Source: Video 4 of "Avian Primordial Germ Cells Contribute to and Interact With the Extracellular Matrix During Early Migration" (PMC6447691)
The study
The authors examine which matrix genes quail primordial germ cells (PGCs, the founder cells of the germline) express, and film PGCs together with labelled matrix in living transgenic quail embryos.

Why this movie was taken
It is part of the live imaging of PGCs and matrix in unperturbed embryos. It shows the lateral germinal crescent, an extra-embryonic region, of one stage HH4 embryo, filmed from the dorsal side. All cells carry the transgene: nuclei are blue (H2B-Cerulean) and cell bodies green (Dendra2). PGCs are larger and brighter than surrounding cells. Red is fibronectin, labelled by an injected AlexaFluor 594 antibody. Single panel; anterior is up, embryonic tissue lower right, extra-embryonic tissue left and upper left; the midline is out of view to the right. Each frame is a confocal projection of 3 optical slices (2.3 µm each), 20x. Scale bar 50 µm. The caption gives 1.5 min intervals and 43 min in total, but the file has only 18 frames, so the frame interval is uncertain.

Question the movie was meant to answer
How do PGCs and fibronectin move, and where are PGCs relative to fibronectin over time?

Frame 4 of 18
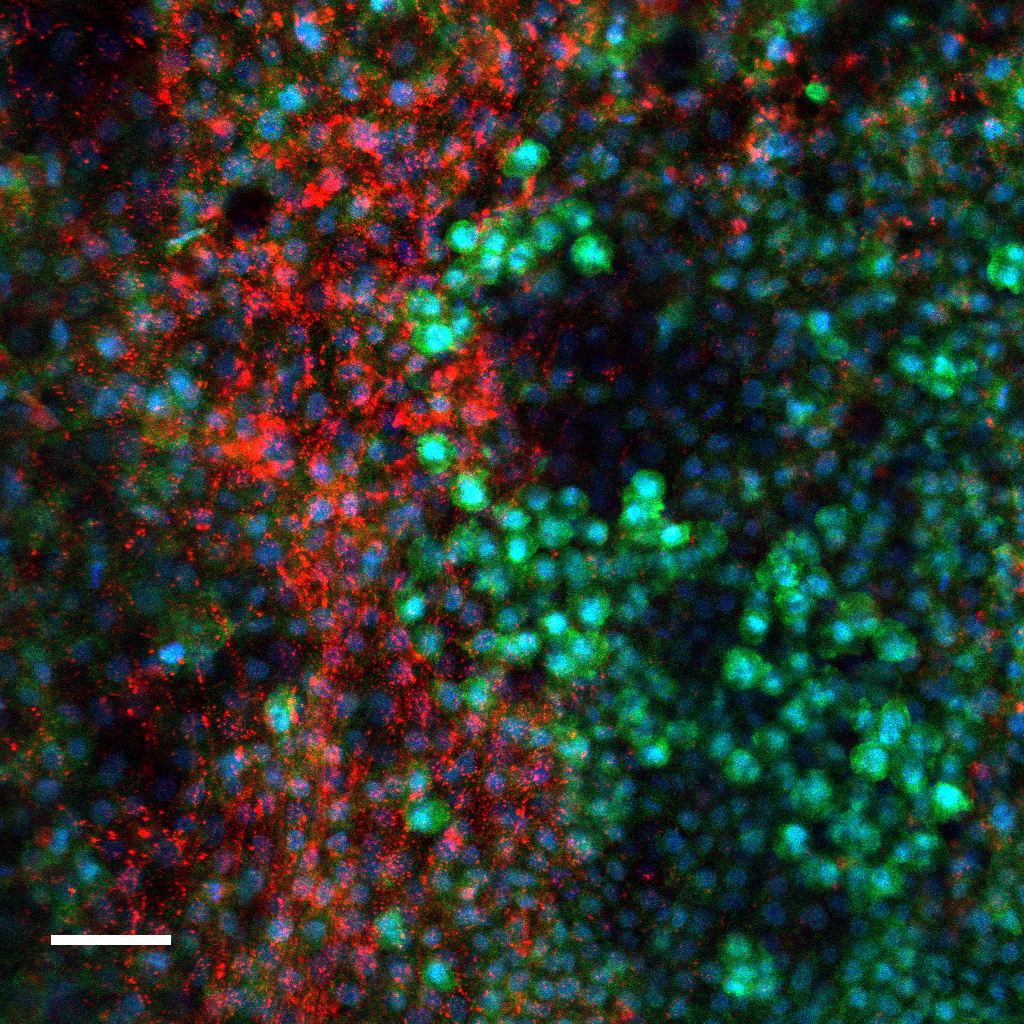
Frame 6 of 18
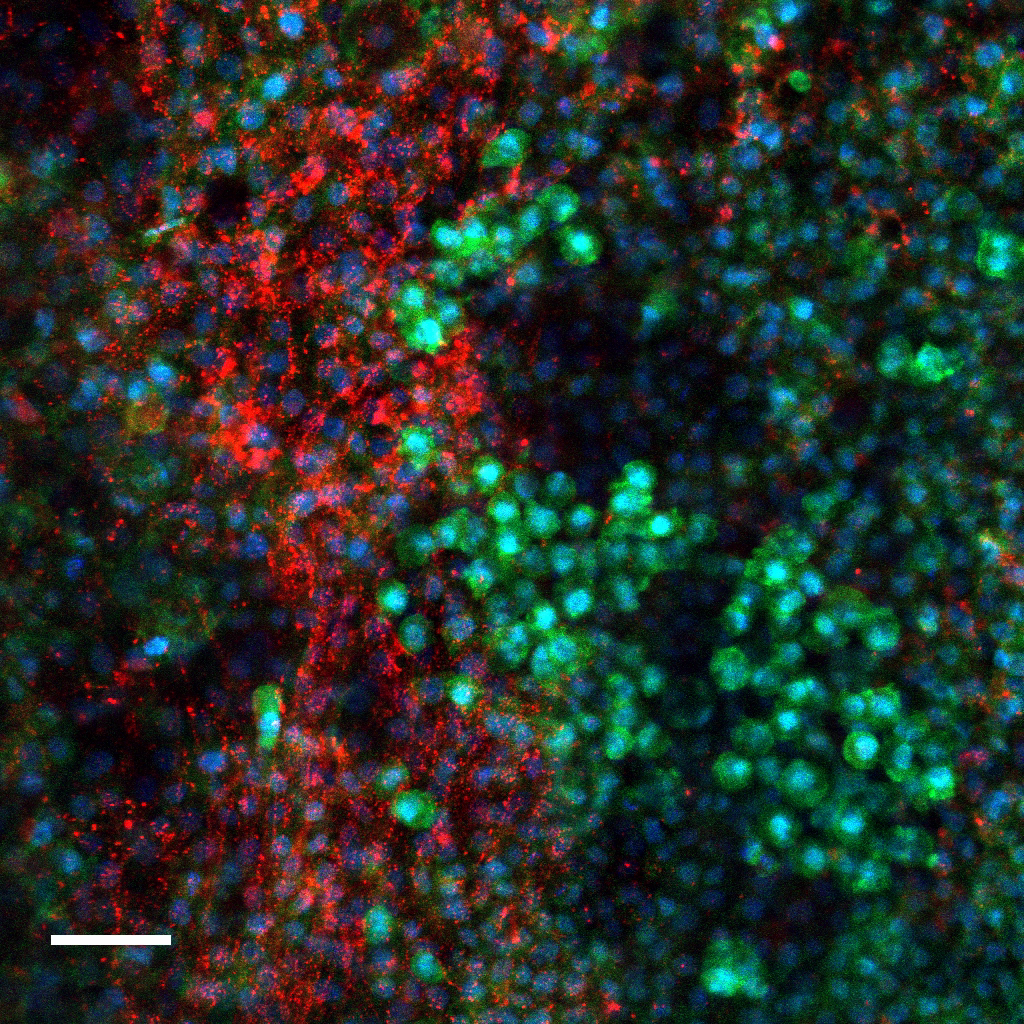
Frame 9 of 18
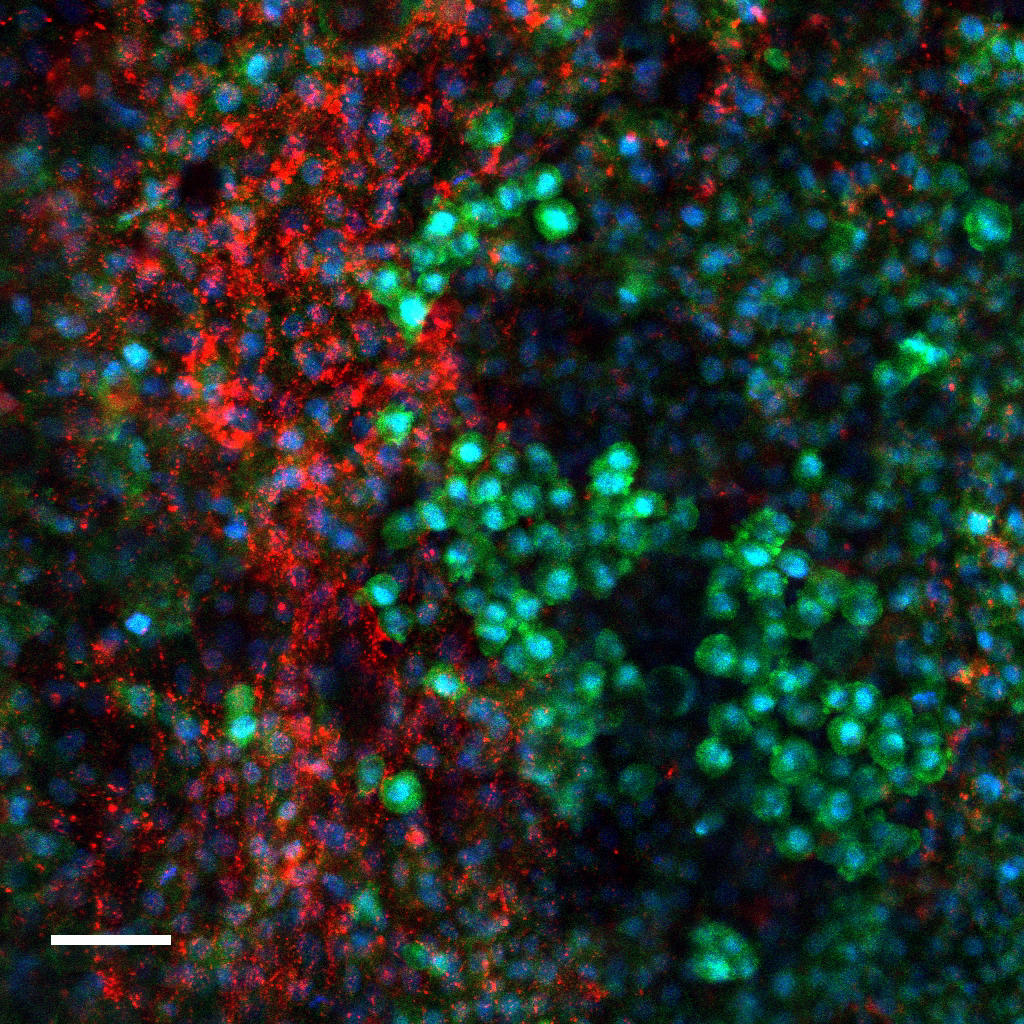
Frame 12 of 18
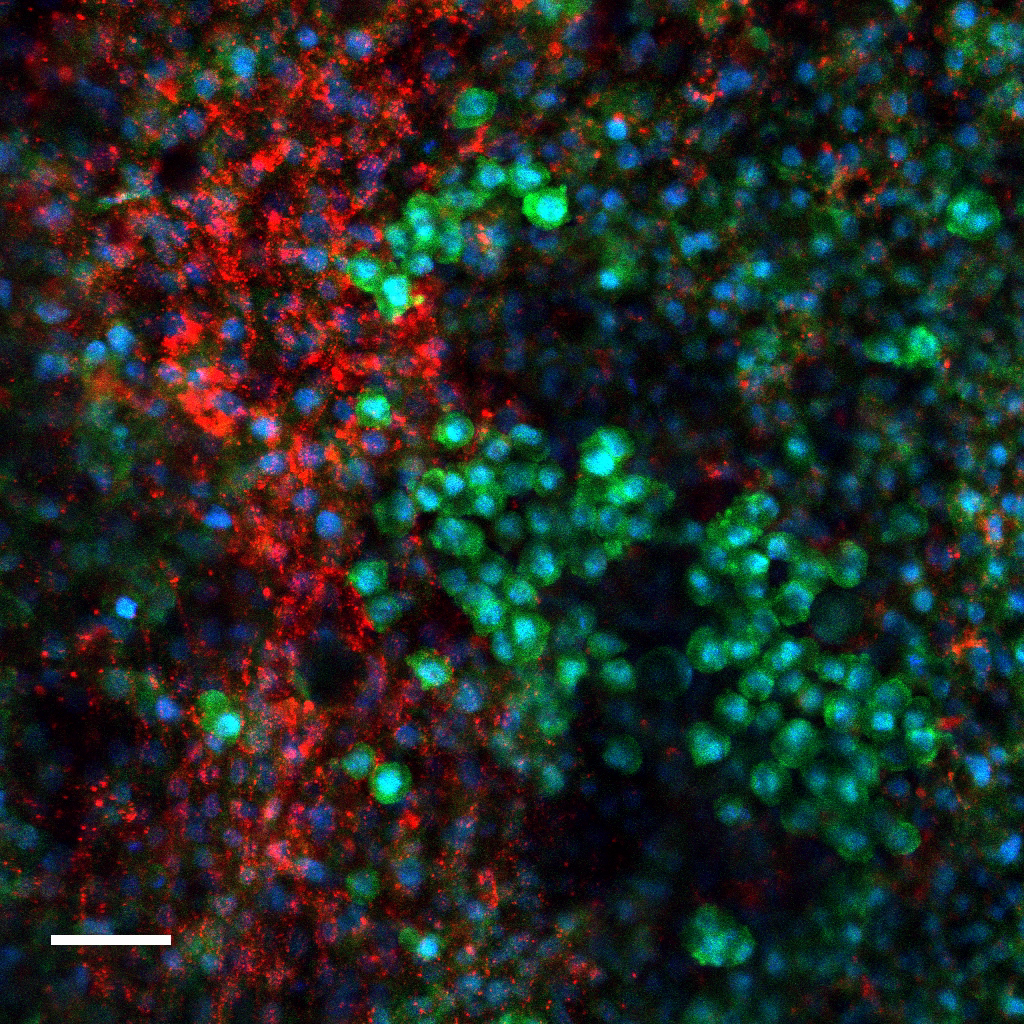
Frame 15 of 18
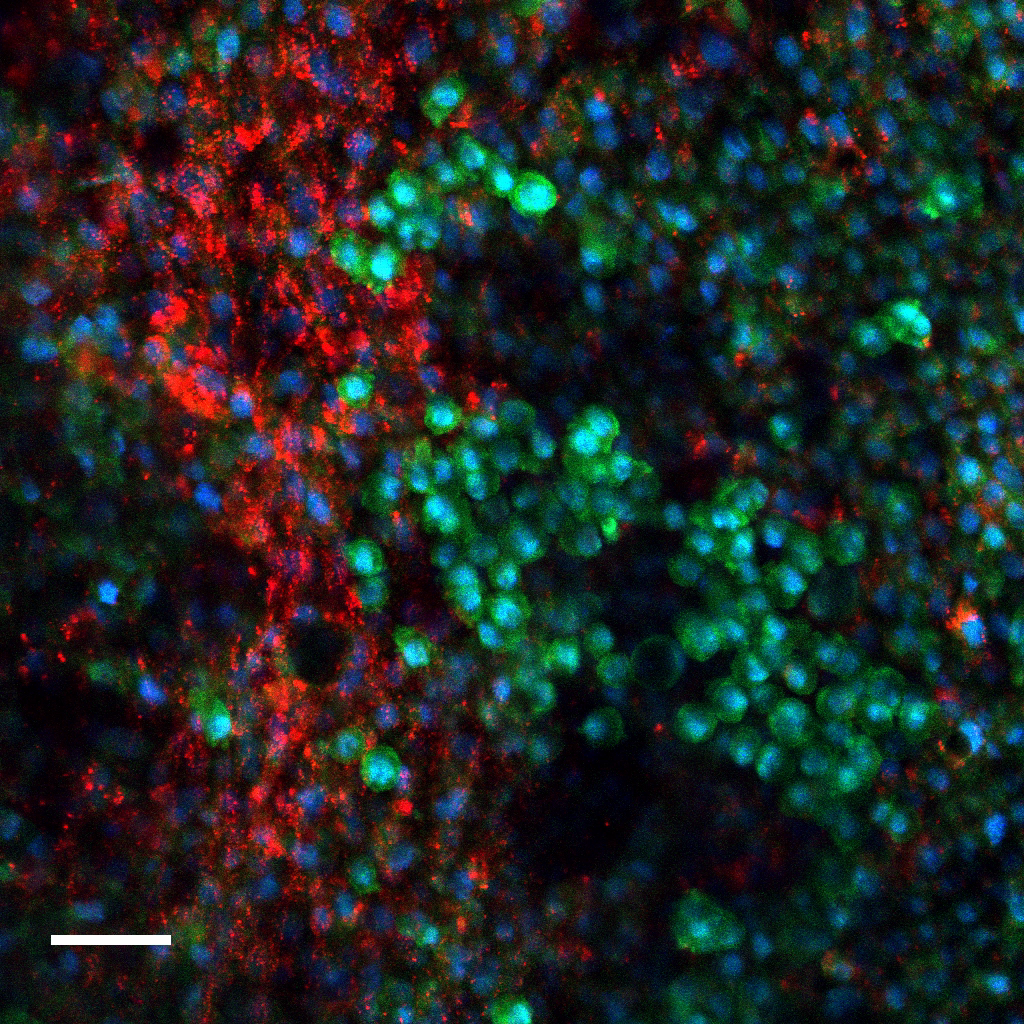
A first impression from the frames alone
A PGC shares the tissue's outward motion but almost none of its forward motion, so it slides back along the fibronectin band. Seen: the cell ends about as far along the anterior-posterior axis as it began, while fibronectin and a bright somatic nucleus just outside it advance by roughly 35 µm. Its outward displacement is close to theirs, so the decoupling is mainly along the band. It stretches beside a strand in frames 4-6, then carries its nucleus at the posterior end. Known: drifting tissue would not normally remove one component of motion from one cell. Inference: contact-guided migration along aligned matrix against the tissue flow, or residence in a layer that flows outward but not forward.

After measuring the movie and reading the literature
Germ cell lags matrix, partly with slow tissue
In one quail embryo, one germ cell drifts outward but not forward while the fibronectin around it moves forward about 28 µm; 11 of 12 ordinary nuclei just behind it also hardly move forward for the first part of the film, so roughly half or more of its apparent backward slide may belong to slow tissue and the rest (about 10-15 µm) to the cell, but its depth was not measured.

The observation holds for one cell in one embryo. Its depth, its mechanics and its repeatability are untested. A bright PGC in the fibronectin band is continuously visible and appears in the authors' crop, Video 5. From frame 4 to 18 it moves 32-33 µm outward and 3-4 µm backward. Fibronectin around it moves 28 µm outward and 28 µm forward. None of 91 nearby puncta was as slow in frames 4-12. The slip along the band is about 31 µm. The cell stretches to about 25 µm in frames 6-7 and later shortens and lengthens again.

The reader offered two readings: guided crawling against tissue flow, or residence in tissue that moves outward but not forward. The stated refutation of the first was somatic nuclei at the same depth with the same missing motion. It is partly met, with depth unknown. On the posterior side, 11 of 12 nuclei within 46 µm moved 15 px or less forward in frames 4-12; one moved 54 px. Just behind the cell, blue windows gave 8-9 px forward against 33-34 px for fibronectin. So fibronectin alone is a poor reference for deciding whether this cell crawled.

Several results go the other way. Of the eight nuclei nearest the cell on any side only three were slow. Only the posterior blue window was clearly slower than fibronectin over frames 4-18. After about frame 13 the slow nuclei advance and the PGC does not. Over frames 4-18 none of 39 tracked nuclei was as slow, and the eight best matches still differ by 11-16 µm; up to frame 14, by 5-12 µm. Taking those matches as the slow tissue, half to two thirds of the slip could be tissue and 10-15 µm the cell's own. That is about one PGC diameter, compatible with the erratic PGC movement the authors describe. Mostly active movement remains possible (0.25). Contact guidance was not tested here. The authors' qualitative integrin-blocking test, in other embryos, left PGC shape changes unaltered.

Whether the slow nuclei form a layer or a posterior patch is not settled; brightness trends did not separate them.

The slide was not reproduced in any of four other movies opened. Nuclei differ from labelled matrix in Videos 2, 3 and 6, from one automated pass without controls. PGCs as a group barely differ from fibronectin along this axis in the main movie.

The paper states PGC movement against flow in general without measuring it. What remains new is one measured cell and a local nuclei-fibronectin disagreement: a new case of a known kind.

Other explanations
1) Active movement of this PGC along the band accounts for most of the slip, contact-guided or not: 0.25. For: 0 of 39 nuclei as slow; only 3 of 8 nearest slow; stretch parallel to the band with nucleus at the rear in frames 5-8; +9 px backward in frames 4-9 against median -3 for posterior nuclei. Against: 11 of 12 posterior nuclei also lack forward motion in frames 4-12. Guidance by matrix itself is untested.
2) Entirely passive, carried by an untracked population at its exact depth: 0.1. Against: 0 of 39; not excluded without the stack.
3) Different cells entering the slices: 0.02. Position and shape continuous.
4) Stage drift, dropped frames or bleaching: 0.02. None gives relative motion between objects in one frame.
5) Nucleus shifting inside a stretched cell: 0.01 as the whole cause; the body centroid also fails to advance.

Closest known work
Nearest opened: PMC6447691, the source. Same: individual PGCs move erratically against tissue and ECM flow, stated for the crop containing this cell. Different: no measurement; nothing on missing forward motion or on nuclei and fibronectin disagreeing. Left as new: one measured cell and one field where 11 of 12 posterior nuclei part from the fibronectin.
PMC3365023 (opened by passages): ECM texture in quail gastrula; cites Zamir 2006, whose title says mesodermal displacement is both cell-autonomous and convective. Zamir 2006 itself was not read.
Not opened, search openings only: PMC7511600 (review of avian gastrulation), PMC12137940 (embryonic and extraembryonic flows in chick), PMC10110502 and PMC8260996 (zebrafish PGC protrusions and blebs).

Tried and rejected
Whole-field flow by channel: red and blue medians similar, so decoupling is local. Masked windows: only the posterior blue window clearly slow. Brightness trend as depth proxy: no separation in four intervals. Automatic PGC tracking against fibronectin: 109 of 208 peaks passed; median forward-axis residual 1.7 µm, sd 5.1; three had 14 µm or more posterior residual, possibly mistracks; the target was not in the printed extremes, so it has no rank among PGCs. In a check, 20 bright-green peaks in the main movie had a median forward-axis difference of only 2.5 px from fibronectin, so PGCs as a group do not show this slide. The lower outer nucleus used as a visual reference is flat to frame 7 and then climbs in the kymograph and may be two nuclei. Video 3 candidate discarded (25 px error). Automatic links in a check agree that some nuclei 30-45 µm away had near-zero forward motion, but used no back-tracking. No further tests were run after the first submission: the call budget was spent.

